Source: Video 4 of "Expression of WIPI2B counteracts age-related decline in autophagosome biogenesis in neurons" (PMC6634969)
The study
The authors culture dorsal root ganglion (DRG) neurons from mice of different ages and use live spinning-disk confocal imaging to ask whether and how the formation of autophagosomes at axon tips changes with age.

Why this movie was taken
It is one of a set following individual autophagosome formation events with several markers at once. It shows the distal neurite of a DRG neuron from an aged mouse (16–17 months) carrying transgenic GFP-LC3B, transfected with mCherry-ATG5 and SNAP-ATG9 and kept 2 days in culture. Four stacked panels, top to bottom: LC3B (labels autophagosome membranes, also diffuse in cytoplasm), Atg5 (part of the elongation complex that helps attach LC3 to membrane), Atg9 (a transmembrane protein thought to arrive with donor membrane), and merge (LC3B green, Atg5 red, Atg9 blue). The arrowhead in the merge marks the punctum the authors followed. Retrograde is to the right. One frame every 3 s for 10 min; the printed clock is min:s. Scale bar 2 µm.

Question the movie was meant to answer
Which of the three proteins are present at the marked punctum, for how long, and does this or its position change during the recording?

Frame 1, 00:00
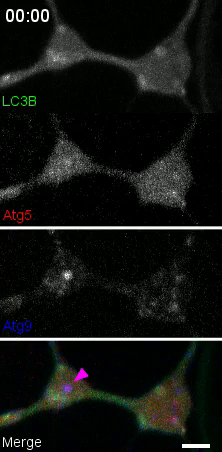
The distal neurite of this aged DRG neuron is a main site of autophagosome formation, and here it forms two flattened swellings joined by a thin neck, with fine processes branching off. In neurons generally, ATG9 vesicles are thought to bring in donor membrane, and the ATG5-containing complex then determines where LC3 is attached to the growing phagophore (PMC10778363). ATG5 is thought to leave as the autophagosome closes, while LC3 stays on its membrane and the organelle is carried retrogradely toward the soma. By following all three proteins at one site, the experiment can ask whether this sequence runs to completion in an old neuron or stops partway.

At the start, the marked site in the more distal swelling holds a compact concentration of Atg9, by far the brightest in the field. Atg5 is already enriched on it, about 1.6 times its grainy cytosolic pool and brighter there than elsewhere in the swelling. LC3B is diffuse and, if anything, slightly low at this site, with no punctum or ring; its brighter patch lies just over 1 µm to one side. The site therefore carries early machinery without evident LC3B-decorated membrane. It could be a young phagophore, a stalled one, or an Atg9-rich endosome or vesicle cluster, and only time can separate these.

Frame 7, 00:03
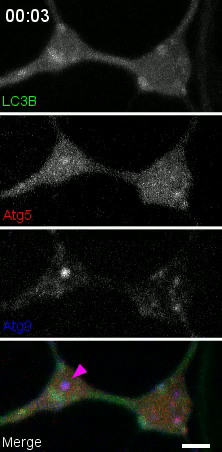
The marked structure keeps its Atg9, and Atg5 now stands out a little more clearly from its cytosolic pool at the same spot. Both signals shift together by only about 0.2 µm, and not retrogradely. That coupled shift strengthens the case that Atg5 sits on the Atg9-bearing structure, though one 3-s step of noisy signal cannot show fresh recruitment. LC3B still forms no distinct punctum or ring there, and its brighter patch remains beside the site. So early machinery is present without visible LC3B-positive membrane, and this is too soon to call the structure stalled.

Farther out along the neurite, a separate LC3B-rich spot moves retrogradely toward this swelling by about 1 µm. Such a step would fit motor-driven transport of an autophagosome. However, Atg5 brightness shifts with it, so a moving bulge of cytoplasm, which would carry the diffuse pools of both proteins, is also possible.

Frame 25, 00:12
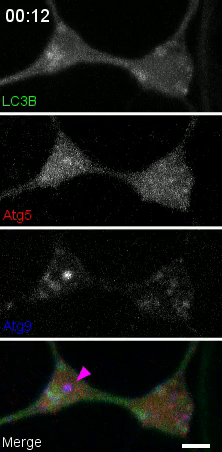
Atg9 and Atg5 stay together at the marked site for 12 s, so this is a persistent assembly rather than a chance overlap of vesicles. Atg9 remains compact and bright, with Atg5 still about 1.6 times its noisy cytosolic pool. The pair drifts by only about 0.25 µm, slightly retrogradely, which looks more like tethering or local jostling than motor-driven transport. LC3B still makes no distinct punctum or ring there. Twelve seconds is too short to call it stalled, since in other neurons autophagosomes take minutes to form.

The LC3B-rich spot farther out seems to reach this swelling, where it can no longer be told from the LC3B patch beside the marked site. The distal shaft narrows behind it in both LC3B and Atg5, which favours a travelling cytoplasmic bulge over a lone autophagosome. Meanwhile the weaker Atg9 puncta in the proximal swelling rearrange, probably as mobile vesicles, while the marked one holds its place.

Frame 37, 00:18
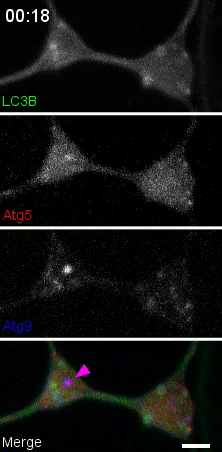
The marked Atg9 structure keeps its Atg5, which now forms a clearer punctum at the same spot, so the co-localisation is firmer, although this noise level cannot establish new recruitment. The pair moves together by about 0.4 µm, mostly across the neurite rather than retrogradely. The edge of the swelling and its neck shift the same way, so the structure is probably carried by local reshaping while staying held in place within the cytoplasm. LC3B still forms no punctum or ring there, so the marked site shows no sign of progressing to an LC3B-decorated phagophore.

Beside it, the broad LC3B patch resolves into a more compact spot, perhaps as the cytoplasm that arrived earlier spreads out. Where the neck joins the proximal swelling, another LC3B-rich spot moves about 0.7 µm retrogradely and toward the cell edge, with weak Atg9 nearby but no distinct Atg5. It could be an autophagosome past the Atg5 stage, or a small membrane bulge.

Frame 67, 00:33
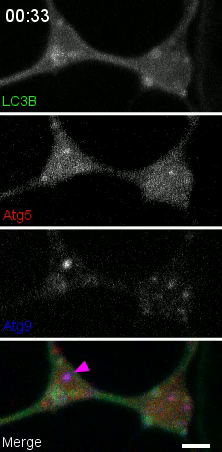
The marked assembly stays in the Atg9- and Atg5-positive, LC3B-poor state for 33 s. Atg9 remains compact, and Atg5 keeps its punctum at the same spot. LC3B does not concentrate there, and its bright patch still lies to one side. The two proteins shift together by about 0.4 µm, again mostly across the neurite and with no net retrograde progress, which fits a structure held in shifting cytoplasm. The time is still too short to separate a slow phagophore from a stalled one.

In the proximal swelling, a second Atg5 punctum emerges from the cytosolic pool and coincides with a small Atg9 punctum through several successive frames, also without a distinct LC3B spot. This may be new assembly, or an existing site moving into focus. Either way, the pairing is probably not unique to the marked structure.

The LC3B-rich spot at the edge near the neck now stays put, so its earlier retrograde step was not the start of sustained transport; a membrane bulge or a docked organelle remains possible.

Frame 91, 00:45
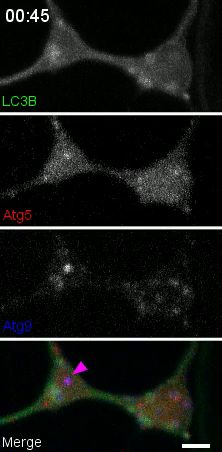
The marked assembly remains tethered while cytoplasm moves past it. Its compact Atg9 and Atg5 punctum drift together by only about 0.3 µm across the neurite, with no retrograde progress. LC3B still makes no punctum or ring there, so after 45 s the early machinery persists without visible LC3B-positive membrane.

By contrast, an LC3B-rich bulge passes from this swelling through the neck, covering roughly 2 µm retrogradely between 00:36 and 00:39, then slows and broadens the entrance to the proximal swelling. Atg5 rises with it, weak Atg9 signal accompanies it, and the neck thins in Atg5 afterwards. This favours a pulse of cytoplasm, perhaps carrying vesicles, over one autophagosome in transport. The marked structure's failure to follow suggests anchoring, probably to cytoskeleton or membrane.

In the proximal swelling, the second Atg5–Atg9 pair persists, while a rounded LC3B-rich structure at its edge lacks distinct Atg5. That could be a later-stage autophagosome, but a membrane bulge remains possible.

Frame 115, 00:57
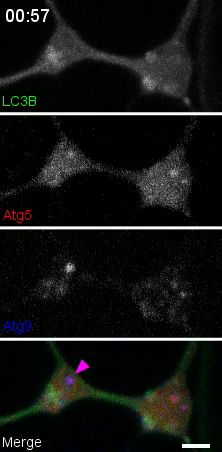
The distal swelling now takes in cytoplasm from its side branch while the marked assembly stays in place. At 00:45 a bulge in that branch contains LC3B, Atg5 and weak Atg9; it moves about 1 µm toward the swelling by 00:48, merges by 00:51, and leaves the branch thin by 00:54. Because all three signals travel together, this is again more likely bulk cytoplasm, perhaps with vesicles, than a single autophagosome.

The marked structure keeps its compact Atg9 with almost no net movement, and LC3B still does not concentrate there after 57 s. Atg5 looks weaker at 00:57, but one noisy frame cannot show dissociation. Its slight offset from Atg9 at 00:54 closes in the next frame, so the pair has not separated.

In the proximal swelling, the pulse that came through the neck settles, leaving a compact LC3B-rich spot at the edge with weak Atg9 and no distinct Atg5. A later-stage autophagosome remains possible. Atg5–Atg9 pairing also persists deeper in that swelling.

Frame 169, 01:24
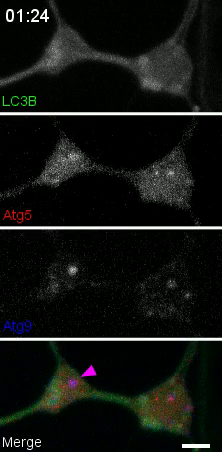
The marked assembly remains early-stage and anchored after 84 s: compact Atg9 persists with Atg5, while LC3B still forms no punctum or ring there. The Atg5 weakness at 00:57 was not dissociation, since a distinct punctum is back by 01:06 and Atg5 is still enriched at 01:24; its fluctuations are probably noise or small focus changes. The structure moves only about 0.3 µm in net terms, without sustained retrograde travel.

The compact LC3B patch beside it spreads and dims, and the LC3B-rich spot at the edge of the proximal swelling flattens into a broader band. Closed autophagosomes would be expected to stay discrete, so this favours redistributing cytoplasm or membrane bulges, although a focus change could contribute.

In the proximal swelling, an Atg5–Atg9 pair persists, while another Atg5 punctum becomes visible from about 01:09 without distinct Atg9. Atg5 enrichment therefore need not coincide with detectable Atg9, perhaps reflecting sites with different composition or stage.

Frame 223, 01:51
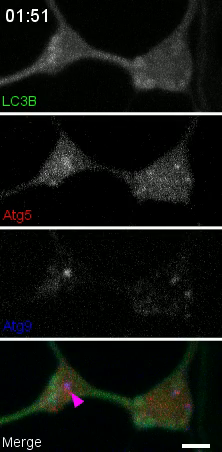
The marked assembly stays in its Atg9- and Atg5-positive, LC3B-poor state to 111 s and moves slightly the wrong way for retrograde clearance. It barely shifts until about 01:42, then slips roughly 0.4 µm distally. Atg9 remains compact, perhaps a little dimmer at 01:51, and Atg5 stays enriched close beside or over it. The small offset at 01:51 is not evidence of dissociation. This fits local jostling of a tethered structure; a phagophore that is slow or stalled remains possible.

LC3B instead concentrates along the distal side of the same swelling, where its patch becomes clumpier. A rounded LC3B-rich spot also persists at the proximal swelling's neck entrance from 01:27 without a stable Atg5 punctum. A docked autophagosome is possible, as is a membrane bulge.

In the proximal swelling, Atg5 now overlaps the Atg9 punctum near the far edge as well as the earlier pair. Persistent pairing without an obvious LC3B ring is therefore probably shared by several sites in this neurite.

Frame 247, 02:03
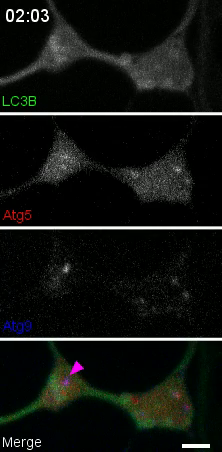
The marked assembly stays tethered in its early-stage state at 123 s. Its compact Atg9 shifts about 0.3 µm across the neurite with no retrograde progress, and Atg5 still forms a punctum on it, about 1.7 times its cytosolic pool at 02:03. LC3B makes no punctum or ring there. The LC3B patch beside it stays broad and clumpy without resolving into a single autophagosome-like structure.

The clearest change is at the proximal swelling's neck entrance. The rounded LC3B-rich spot stays nearly still until 01:57, then moves about 0.9 µm distally, into the neck, by 02:03. An Atg5 punctum just behind it, without distinct Atg9, travels the same way by a similar distance, and the swelling's edge extends with them. This shared movement favours cytoplasm or membrane reshaping that carries both along, and argues against a docked organelle. An autophagosome carried within the bulge remains possible, but its movement is opposite to clearance toward the soma.

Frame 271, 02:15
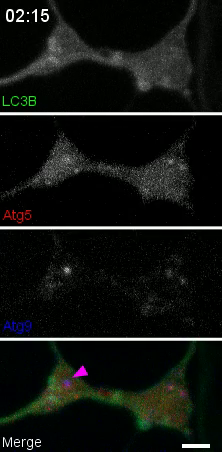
The Atg5-rich structure in the neck now moves on its own: it travels about 2 µm distally, mostly by 02:09, and passes the LC3B-rich spot, which covers only about 0.5 µm. This weakens my earlier reading that one cytoplasmic bulge carries both. The structure is poor in LC3B and has no distinct Atg9, so it is probably not a typical growing phagophore. It could be a separate compartment that excludes cytosolic LC3B. mCherry survives in acidic organelles, so a degradative organelle holding mCherry-ATG5 is also possible. The neck widens and fills with Atg5 signal around it, so cytoplasm is probably flowing too.

The marked assembly does not join this movement. After 135 s, its Atg9 stays compact with Atg5 overlapping, clearest at 02:12, and it drifts only about 0.2 µm. LC3B still forms no punctum or ring there; its brighter clumps stay on the distal side of the swelling. The site remains tethered and early-stage.

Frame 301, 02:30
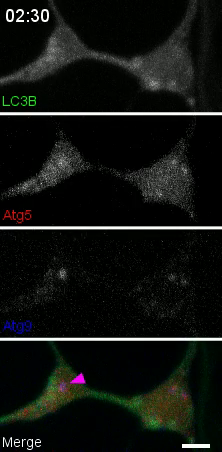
The cytoplasmic pulse that entered the neck now runs on through the distal swelling and out of it. By 02:27 the neck has thinned and lost much of its Atg5, while by 02:30 the shaft beyond the swelling thickens with LC3B, Atg5 and weak Atg9. That shared filling again suggests bulk flow, perhaps driven by contraction of the neck. The LC3B-excluding structure is last recognisable in the neck at 02:15. A small Atg5 spot lies at about the same place at 02:21–02:24 and is lost by 02:27, so whether the structure stayed in the neck, collapsed or left focus is open. A separate Atg5 spot already sits in the distal swelling at 02:15–02:18, so there is no sign that the structure entered it. The LC3B-rich spot in the neck reverses, moving about 1.4 µm retrogradely and broadening into the proximal swelling's entrance. This back-and-forth motion fits a shifting bulge better than committed autophagosome transport.

The marked assembly is not swept along. It drifts only about 0.4 µm, partly distally, and still combines Atg9 and Atg5 after 150 s without an LC3B punctum or ring. Its Atg9 dims together with the rest of the Atg9 pool, which fits bleaching or focus and not disassembly.

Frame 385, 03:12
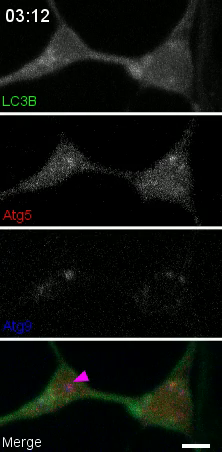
The marked assembly creeps about 0.5 µm retrogradely over 42 s while keeping its early-stage composition. It moves in two small steps, by 02:51 and after 03:03, with a near-standstill between. The surrounding swelling shifts somewhat the same way, so jostling on a tether or passive carriage is likelier than sustained motor transport. Atg9 stays compact and Atg5 stays with it, distinct at 03:12 and slightly to one side. LC3B still makes no punctum or ring there after 192 s, which makes a stalled or very slow phagophore more plausible.

The outward pulse subsides: the shaft beyond the swelling loses Atg5 and thins. LC3B remains concentrated on the swelling's distal side, with a weak Atg9 patch nearby but no distinct Atg5. In the proximal swelling, the LC3B-rich edge shifts and gathers at the neck entrance by 03:12, probably through further membrane and cytoplasm reshaping. Its Atg5–Atg9 sites persist, and at the deeper one, where Atg5 is strongest, an LC3B-rich patch overlaps the pair from about 03:06. That could be LC3B gathering on a forming phagophore, or a chance overlap.

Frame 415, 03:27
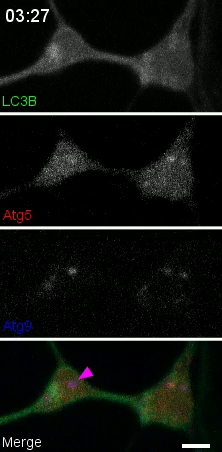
The distal shaft empties into the distal swelling. By 03:27 the shaft has thinned and Atg5 has largely withdrawn from it, while the swelling's distal LC3B patch moves roughly 0.8 µm inward and becomes more compact. The weak Atg9 patch nearby shifts the same way, so bulk inflow or membrane shortening is likelier than transport of one autophagosome. The LC3B concentration could contain autophagosomal membrane, but no ring is resolved.

The marked assembly stays nearly still until 03:24, then steps about 0.3 µm, partly retrogradely, as the swelling reshapes. This timing favours passive carriage on a tether over motor transport. Atg9 remains compact with Atg5 overlapping it, and the side-by-side offset at 03:12 closes by 03:15, so the pair was not separating. After 207 s LC3B still makes no punctum or ring there, consistent with a stalled or very slow phagophore.

In the proximal swelling, the LC3B-rich bulge at the neck entrance spreads inward and flattens, again arguing against a discrete autophagosome. The deeper Atg5–Atg9 site differs from the marked one: a compact part of an LC3B-rich patch lies within about 0.2 µm of it at 03:24–03:27.

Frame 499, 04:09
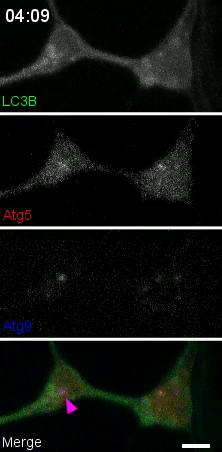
The marked assembly moves away from the soma, against the direction of autophagosome clearance, and keeps its early-stage composition. It shifts about 0.4 µm across the neurite by 03:36, barely moves until 04:00, then slips about 0.6 µm distally by 04:09. Atg5 is briefly weak or offset at 03:33 but is back by 03:39, and both proteins make the last jump together. This looks like a slack tether or local pull, with no sign of committed retrograde transport. The jump brings the assembly closer to the broad LC3B patch, yet LC3B forms no punctum or ring at the site after 249 s. A stalled phagophore is increasingly plausible, although a persistent Atg9–Atg5 cluster that never became one still fits.

In the proximal swelling, by contrast, an Atg5–Atg9 site now carries LC3B. The pair shifts about 0.7 µm distally between 03:33 and 03:39, too early to share one pull with the marked assembly. From 03:39 a small discrete LC3B spot coincides with it to within about 0.2 µm. Atg5 there is at its strongest around 04:00 and Atg9 stays distinct. All three markers together fit a phagophore acquiring LC3B, though no ring is resolved. It also shows that an LC3B spot on such a pair is detectable here, which makes its absence from the marked site more meaningful.

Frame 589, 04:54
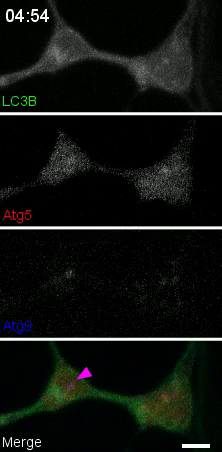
The marked assembly reverses its earlier distal slip, gaining about 0.6 µm retrogradely while cytoplasm beside it moves the opposite way. An LC3B- and Atg5-filled bulge leaves the distal swelling and travels about 2 µm outward along the shaft between about 04:18 and 04:42, with weak Atg9, leaving the shaft next to the swelling thin. The assembly stays nearly still until 04:30, then advances in two steps, by 04:39 and again by 04:54. It is therefore not simply carried by the flow. Rebound of the swelling on a tether could move it, and so could brief motor pulls.

Atg9 remains compact, if dimmer, at 294 s. Atg5 stays on it throughout, still about 1.7 times its cytosolic pool at 04:54. LC3B forms no punctum or ring, so nothing indicates maturation.

In the proximal swelling, the small LC3B spot stays with its Atg5–Atg9 pair to 04:54. Atg5 there weakens somewhat from its peak near 04:00 but remains distinct. This site has thus combined all three markers for over a minute, consistent with a phagophore further along than the marked one.

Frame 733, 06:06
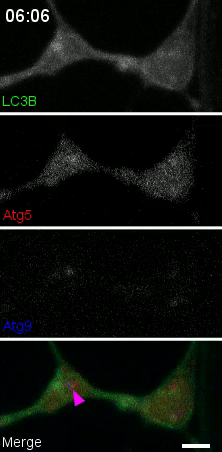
The marked assembly is still in its early-stage state at 366 s and makes almost no net progress toward the soma. It drifts about 0.7 µm toward the swelling's edge, mostly across the neurite, by 05:42, then returns about 0.6 µm by 05:54. This excursion and return fit a structure held on a tether. Atg5 stays a distinct punctum on it. At 06:06 it lies slightly to the retrograde side of Atg9, an offset that has closed before.

LC3B still makes no punctum or ring at the site. It gathers instead into a compact spot more than 1 µm distal to it by 05:54, together with weak Atg9 but no distinct Atg5. That could be autophagosomal membrane past the Atg5 stage, although similar concentrations have loosened before.

Cytoplasm sloshes on both sides. The bulge in the distal shaft comes back nearly 2 µm toward the swelling by about 05:33, then moves out again. An LC3B-rich bulge leaves the proximal swelling and moves roughly 1.8 µm distally between 05:30 and 05:54, with Atg5 filling the neck, again favouring flow over autophagosome transport. In the proximal swelling, the LC3B spot stays with its Atg5–Atg9 pair until about 05:12; later it blends with a larger LC3B patch and its fate is uncertain.

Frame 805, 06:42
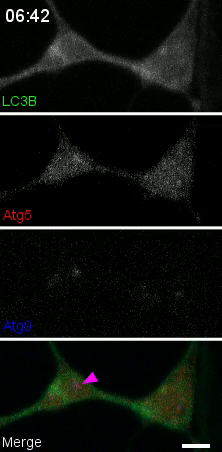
The marked assembly now makes one of its clearer advances toward the soma, about 0.5 µm, without changing its early-stage composition. It barely moves until 06:18, gains most of this distance by about 06:30, then nearly stops again. Atg5 travels with Atg9, and the side-by-side offset at 06:06 has closed by 06:12, so the pair was not separating. LC3B forms no punctum or ring there after 402 s, so a stalled phagophore, or a persistent cluster that never became one, remains likely.

The LC3B-rich bulge in the neck also reverses, moving about 1.5 µm retrogradely and broadening into the proximal swelling's entrance, while the neck loses Atg5. The overlapping timing suggests that returning cytoplasm carries the assembly, although a brief motor pull is possible. However, the LC3B patch distal to the site, with its weak Atg9, does not follow, so the swelling is not moving as one block.

In the proximal swelling, a small LC3B spot stays discrete and nearly stationary, a better autophagosome candidate than the shifting bulges.

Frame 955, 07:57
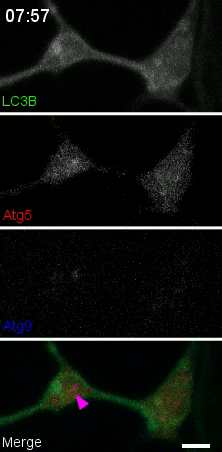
The marked assembly remains early-stage at 477 s, and its latest advance toward the soma did not become transport. It creeps about 0.2 µm further retrogradely by 07:06, slips roughly 0.6 µm distally by 07:12, barely moves until 07:45, then recovers about 0.3 µm, for almost no net gain. Atg9 is dimmer, as the whole Atg9 pool is, so partly from bleaching, but stays compact, and Atg5 is still a distinct punctum overlapping it at 07:57. Brief motor pulls on a tether could do this, as could local reshaping. LC3B forms no punctum or ring there, strengthening the case for a stalled phagophore or a persistent Atg9–Atg5 cluster.

Nearby, the LC3B patch tightens toward the swelling's distal edge by 07:45 and stays concentrated to 07:57, with weak Atg9 but no distinct Atg5. It lies about 1 µm from the site and could be autophagosomal membrane past the Atg5 stage, though no ring is resolved.

The neck thins and loses Atg5, while the proximal swelling pushes out a lobe that Atg5 and LC3B both fill, probably cytoplasm. A small LC3B spot near the neck entrance remains an autophagosome candidate, though its continuity with the earlier one is uncertain.

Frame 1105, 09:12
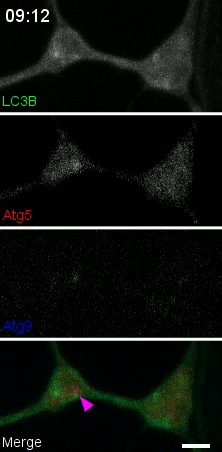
The marked assembly reaches 552 s still tethered, but LC3B now comes close to it. Its compact, dim Atg9 edges about 0.3 µm retrogradely, mostly by 08:42, then gives nearly all of it back by 09:12, leaving only a shift of about 0.2 µm across the neurite. That reversal again fits local jostling or brief, failed motor pulls. Atg5 is weaker around 08:33 but stays above its cytosolic pool, and is a distinct punctum overlapping Atg9 at 09:12. A faint, small LC3B spot appears beside the pair at 09:09–09:12, about 0.3–0.4 µm from the Atg9 centre. It could be a first trace of LC3B on membrane at this site, or an unrelated structure passing by; two frames cannot decide. The brighter LC3B spot stays more than 1 µm distal.

Around it the neurite keeps reshaping. The proximal swelling draws in its lobe by about 08:45, and a thin process containing LC3B and some Atg5 becomes visible from its other corner by 09:00. The neck thickens in LC3B by 09:12, while the distal swelling's side branch thins. An LC3B spot is again visible near the neck entrance, but cannot be matched confidently to the earlier candidate.

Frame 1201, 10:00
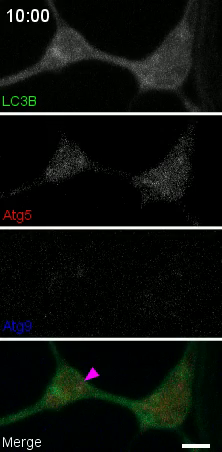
The marked assembly ends the 10-min recording still early-stage and without sustained transport. It stays nearly still until about 09:18, advances roughly 0.4 µm retrogradely by 09:36, then stops, drifting mainly across the neurite toward the swelling's edge. Atg9 and Atg5 make the step together, with Atg5 a distinct punctum at 09:36 and 09:42. By 10:00 both are faint, but Atg5 is still about 1.6 times its cytosolic pool and Atg9 is still locally concentrated, so neither has left. The faint LC3B spot beside the site is clearest at 09:15–09:18, about 0.35 µm away, and is no longer consistently there after about 09:30, so LC3B does not settle on the assembly. The main LC3B concentration stays distal.

Meanwhile, LC3B and Atg5 fill the proximal swelling's neck entrance by 09:27; an LC3B-rich spot there, clear at 09:36, spreads by 09:51, so inflowing cytoplasm may also have carried the assembly.

In another aged neuron from this study, a productive site gained LC3B within about 20 s of the start of its recording and lost Atg5 by about 01:30. Ten minutes of Atg9–Atg5 persistence without lasting LC3B therefore best fits a stalled phagophore, although an Atg9–Atg5 cluster that never became one cannot be excluded.

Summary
In neurons generally, ATG9 vesicles are thought to supply membrane, the ATG5-containing complex helps attach LC3 (PMC10778363), ATG5 leaves as the autophagosome closes, and the organelle then travels toward the soma. In this aged distal neurite, the marked site never visibly completes that sequence. Compact Atg9 and an Atg5 punctum, about 1.6 times its cytosolic pool, are present at 00:00, and the pair persists to 10:00. LC3B never peaks on it; only a faint LC3B spot passes about 0.3–0.4 µm away around 09:09–09:18. By contrast, an Atg5–Atg9 site in the proximal swelling carries a discrete LC3B spot from 03:39 to about 05:12.

The assembly jostles by fractions of a micrometre, slipping distally around 04:09 and advancing around 06:18–06:30 and 09:18–09:36. Its net retrograde shift is only about 1 µm, still within its swelling. Meanwhile, cytoplasm pulses through the neck, shaft and branches (00:36–00:39, 02:15–02:30, 04:18–06:42). The assembly does not follow these pulses, which suggests tethering.

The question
The movie largely answers it. Atg9 and Atg5 coexist at the marked site for the full 10 min: Atg5 is above nearly all the surrounding swelling in almost every frame, with one brief weak or offset moment at 03:33. Atg9 fades strongly, but so does the Atg9 pool across the neurite, as bleaching would do. LC3B is not enriched at the Atg9 centre at any time. The position changes by about 1 µm retrogradely, through small reversible steps rather than sustained transport.

In a productive event in another aged neuron from this study, LC3B joined Atg5 by about 00:18 and Atg5 was gone by about 01:30. Against that, a stalled phagophore fits best here, but a non-productive Atg9–Atg5 cluster or very slow formation remains possible. One site without a young-neuron comparison cannot show an effect of age.

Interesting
1. Two Atg5–Atg9 sites in the same neurite behave differently: the marked one stays free of LC3B, while the proximal one gains an LC3B spot, with Atg5 strongest near 04:00. Whether Atg5 then leaves is unclear, because the spot blends with other LC3B after about 05:12. Confidence in the three-way overlap is fairly high, in true phagophore growth moderate. WIPI2 or ATG16L1 markers at both sites, endogenously tagged proteins and correlative electron microscopy could show what the stalled site lacks.

2. An Atg5-rich structure that excludes LC3B moves about 2 µm distally into the neck by 02:15, without distinct Atg9. It could be a degradative organelle holding acid-resistant mCherry-ATG5, or another compartment that excludes cytosol. Confidence is high in the movement and low in identity. LAMP1 or LysoTracker labelling, plus ATG5 with an acid-sensitive tag, would test it.

3. Cytoplasm moves both ways through the neck and the distal shaft while the marked assembly stays behind. Confidence in the movement is high; tethering, perhaps to ER or cytoskeleton, is a guess. ER and volume markers, with brief actin or microtubule disruption, could test whether the assembly is released.

4. From about 05:54 to the end, the distal swelling holds a compact LC3B spot with weak Atg9 but no distinct Atg5, more than 1 µm from the marked site. It may be an autophagosome past the Atg5 stage that is not being cleared, but no ring is resolved. Confidence is low to moderate; an inner-membrane or syntaxin-17 marker would test closure.

